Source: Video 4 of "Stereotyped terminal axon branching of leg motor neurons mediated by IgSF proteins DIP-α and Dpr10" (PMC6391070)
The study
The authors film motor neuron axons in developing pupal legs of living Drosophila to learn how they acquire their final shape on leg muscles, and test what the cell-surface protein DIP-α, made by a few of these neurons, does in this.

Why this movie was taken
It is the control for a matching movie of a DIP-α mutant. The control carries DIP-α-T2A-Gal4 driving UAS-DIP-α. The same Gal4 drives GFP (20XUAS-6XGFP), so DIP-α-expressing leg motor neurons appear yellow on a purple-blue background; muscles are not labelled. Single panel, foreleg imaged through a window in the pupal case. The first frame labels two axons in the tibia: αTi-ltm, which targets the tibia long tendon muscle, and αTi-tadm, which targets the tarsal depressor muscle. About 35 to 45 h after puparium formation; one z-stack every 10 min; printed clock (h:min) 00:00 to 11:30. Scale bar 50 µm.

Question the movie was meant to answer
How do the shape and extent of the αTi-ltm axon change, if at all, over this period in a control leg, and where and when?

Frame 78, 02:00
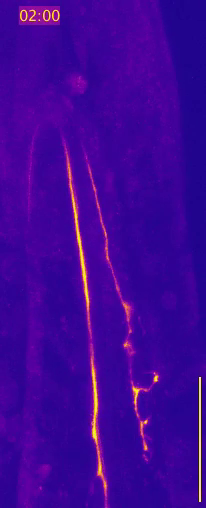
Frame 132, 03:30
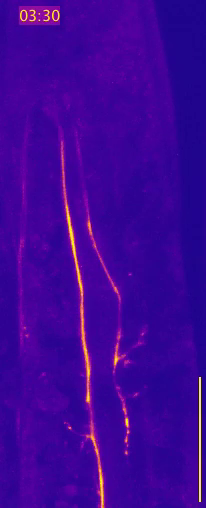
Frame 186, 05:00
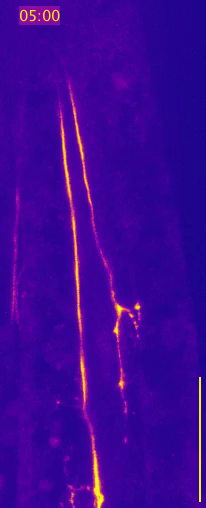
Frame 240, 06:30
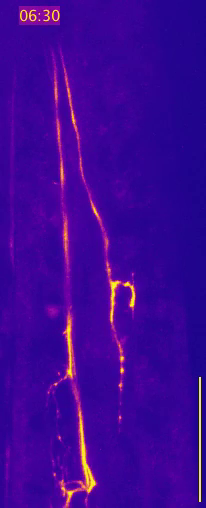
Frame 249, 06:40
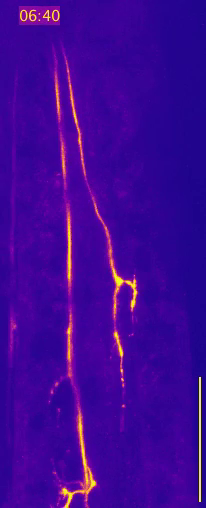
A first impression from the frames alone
The lasting branch reverses direction while its base climbs the shaft, as if its outer end were anchored and the base zippered past it. Seen: from about 01:30 to 03:50 the process points sideways and proximally, with its outer end several µm closer to the knee than its base. Between 03:30 and 04:10 the base moves proximally clearly more than the shaft bend above it, while the outer end moves much less. By 04:10-04:30 the process is almost perpendicular to the shaft, and by 06:10 its outer part points distally. The notes treat base sliding and later distal growth as separate events. Read together, they suggest that an outer contact site is held first and the base then slides along the parent axon, so the branch angle is set by where the anchor lies rather than by where the process sprouted. Inference: this needs membrane zippering or tension between the branch and shaft. A new distal arm replacing the old proximal one is the main alternative, because twigs turn over at 04:10-05:30.

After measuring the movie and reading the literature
A nerve branch's root slides up its axon
In two of two control fly legs that show it, the root of a motor-axon side branch slid about 11-13 micrometres toward the knee along its parent axon while the branch's outer end moved less; what pulls it, and whether the outer end is truly anchored to muscle, is untested.

First, what could not be tested: the movies carry no muscle label, no 3D data, no stacks faster than 10 min, and no cutting or force measurement. Anchorage, tension and zippering are therefore inference.

What is seen is narrower than the first reader's account but real. While a young motor axon settles on a pupal leg muscle, one side process becomes a lasting branch. Between 03:00 and 04:10 in Video 4, after correcting for the leg's drift, the root of this branch moves 12.8 um toward the knee; four background windows agree on the drift over this span. The knee-side end of the outer arm moves 2.4 um, though a centroid mixing both outer arms moves 8 um. A nub on the shaft stays in place as the root climbs to it, so the root slides along the axon. The stem shortens and turns from slanting to near-perpendicular.

Video 2, a wild-type leg without DIP-alpha overexpression, repeats it: a root climbs 11-12 um past an outer bead that moves 5 um, taking the stem from pointing toward the knee to pointing away. That makes 2 of 2 measured branches in 2 control legs. The DIP-alpha mutant movies cannot test it: Video 5 forms no lasting side branch, and Video 3 shows a hairpin that changes direction by arm selection.

Several measurements go against the full account. After 04:40 in Video 4 the root, the outer end and a shaft twig all move together, so this later 8 um is not sliding past an anchor. A distal outer arm exists beside the proximal one from 02:40, and a proximal arm is present again at 06:30, so the apparent reversal there is partly a choice between arms. In Video 2 the root overshoots perpendicular, which stem shortening alone would not give. At 04:00 a second root 15 px nearer the knee forms a small loop, and the root settles near such spots, as stepwise bridging would predict.

I favour a mobile junction drawn toward a better-held outer contact (about 50%), with stepwise root replacement as the main rival (25-30%). Unlabelled sister axons could be the zipper partner.

The source paper marks the branch point in Fig. 6B but describes only stabilisation and lengthening. Shaft zippering and tension-driven shifts of branch points are already described, and contact-stabilised filopodia are known in pupal motor axons. What is left is a modest new in vivo case. Two-minute 3D imaging with a muscle marker, and a cut of the outer arm, would decide.

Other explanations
1) Stepwise root replacement: a spur nearer the knee bridges to the outer bead and the older root is lost. For: loop at 04:00 with roots at 335 and 350 px; nub at 348 predates the base's arrival; 10-min sampling. Against: intermediate bases at 371, 362 and 350 px; rounded moving corner in Video 2. About 25-30%, possibly mixed with sliding.
2) Distal arm replacing the proximal arm: true in part for direction in Video 4 (both arms from 02:40), and seen in mutant Video 3; does not explain base movement. About 5% as a full explanation.
3) Tissue drift, or sliding of the whole axon: about 9 um of drift at 03:00-04:10 is removed; other shaft marks move 0-4 um against 12.8 um for the base. But it explains much of the second phase (04:40-06:00). About 10% for the first phase.
4) Moving defasciculation point along unlabelled sister axons: not excluded; a form of zippering with another partner (bundles shown in Fig. 6 supp. 1C).
5) Projection artefact from turning in z: possible for the angle; poor fit to 11-13 um of base travel along the shaft. About 5%.

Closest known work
Nearest: PMC5478281 (opened, passages), axon shaft zippering in cultured mouse olfactory axons, set by tension against adhesion. It also says that at a branch point three tensions must balance unless the junction is firmly attached, and that breaking the balance shifts the branch point fast and adjusts the branch angles, citing Bray 1979, Condron and Zinn 1997 (arbor geometry in vivo) and Shefi 2004 (none opened). Same: mobile junctions, geometry set by pulls and adhesion. Left as new: measured sliding of a branch root in a pupal fly leg motor axon, 2 branches; the in vivo principle itself is already cited there.
PMC5869020 (opened, passages): pupal fly abdominal motor axons, filopodia stabilised by Neurexin/Neuroligin contacts ('stick and grow'). Same: contact stabilises a branch. Differs: no base sliding in passages read.
PMC4699001 (abstract only): zippering model.
PMC6391070 (source, opened): branch stabilises; no sliding described.

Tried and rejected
The earlier figure of 20 um of sliding was dropped: the last part (after 04:40) is largely shared by the outer end and the shaft twig. Automatic shaft tracing failed at some times (e.g. 06:10), so bases come from hand-set windows refined by intensity and are not blind. Raw coordinates mislead because the field drifts. The shaft bend was dropped because it fades after about 04:40. The between-axon window gave a false +27 px jump. 01:30-01:50 in Video 4 was not used for travel (frame jump, r 0.45). The brightest outer point in Video 4 hops between arms (379, 355, 347, 366, 340, 358 px), so it is not a track of one bead. Clean one-process rotation was rejected for Video 4.

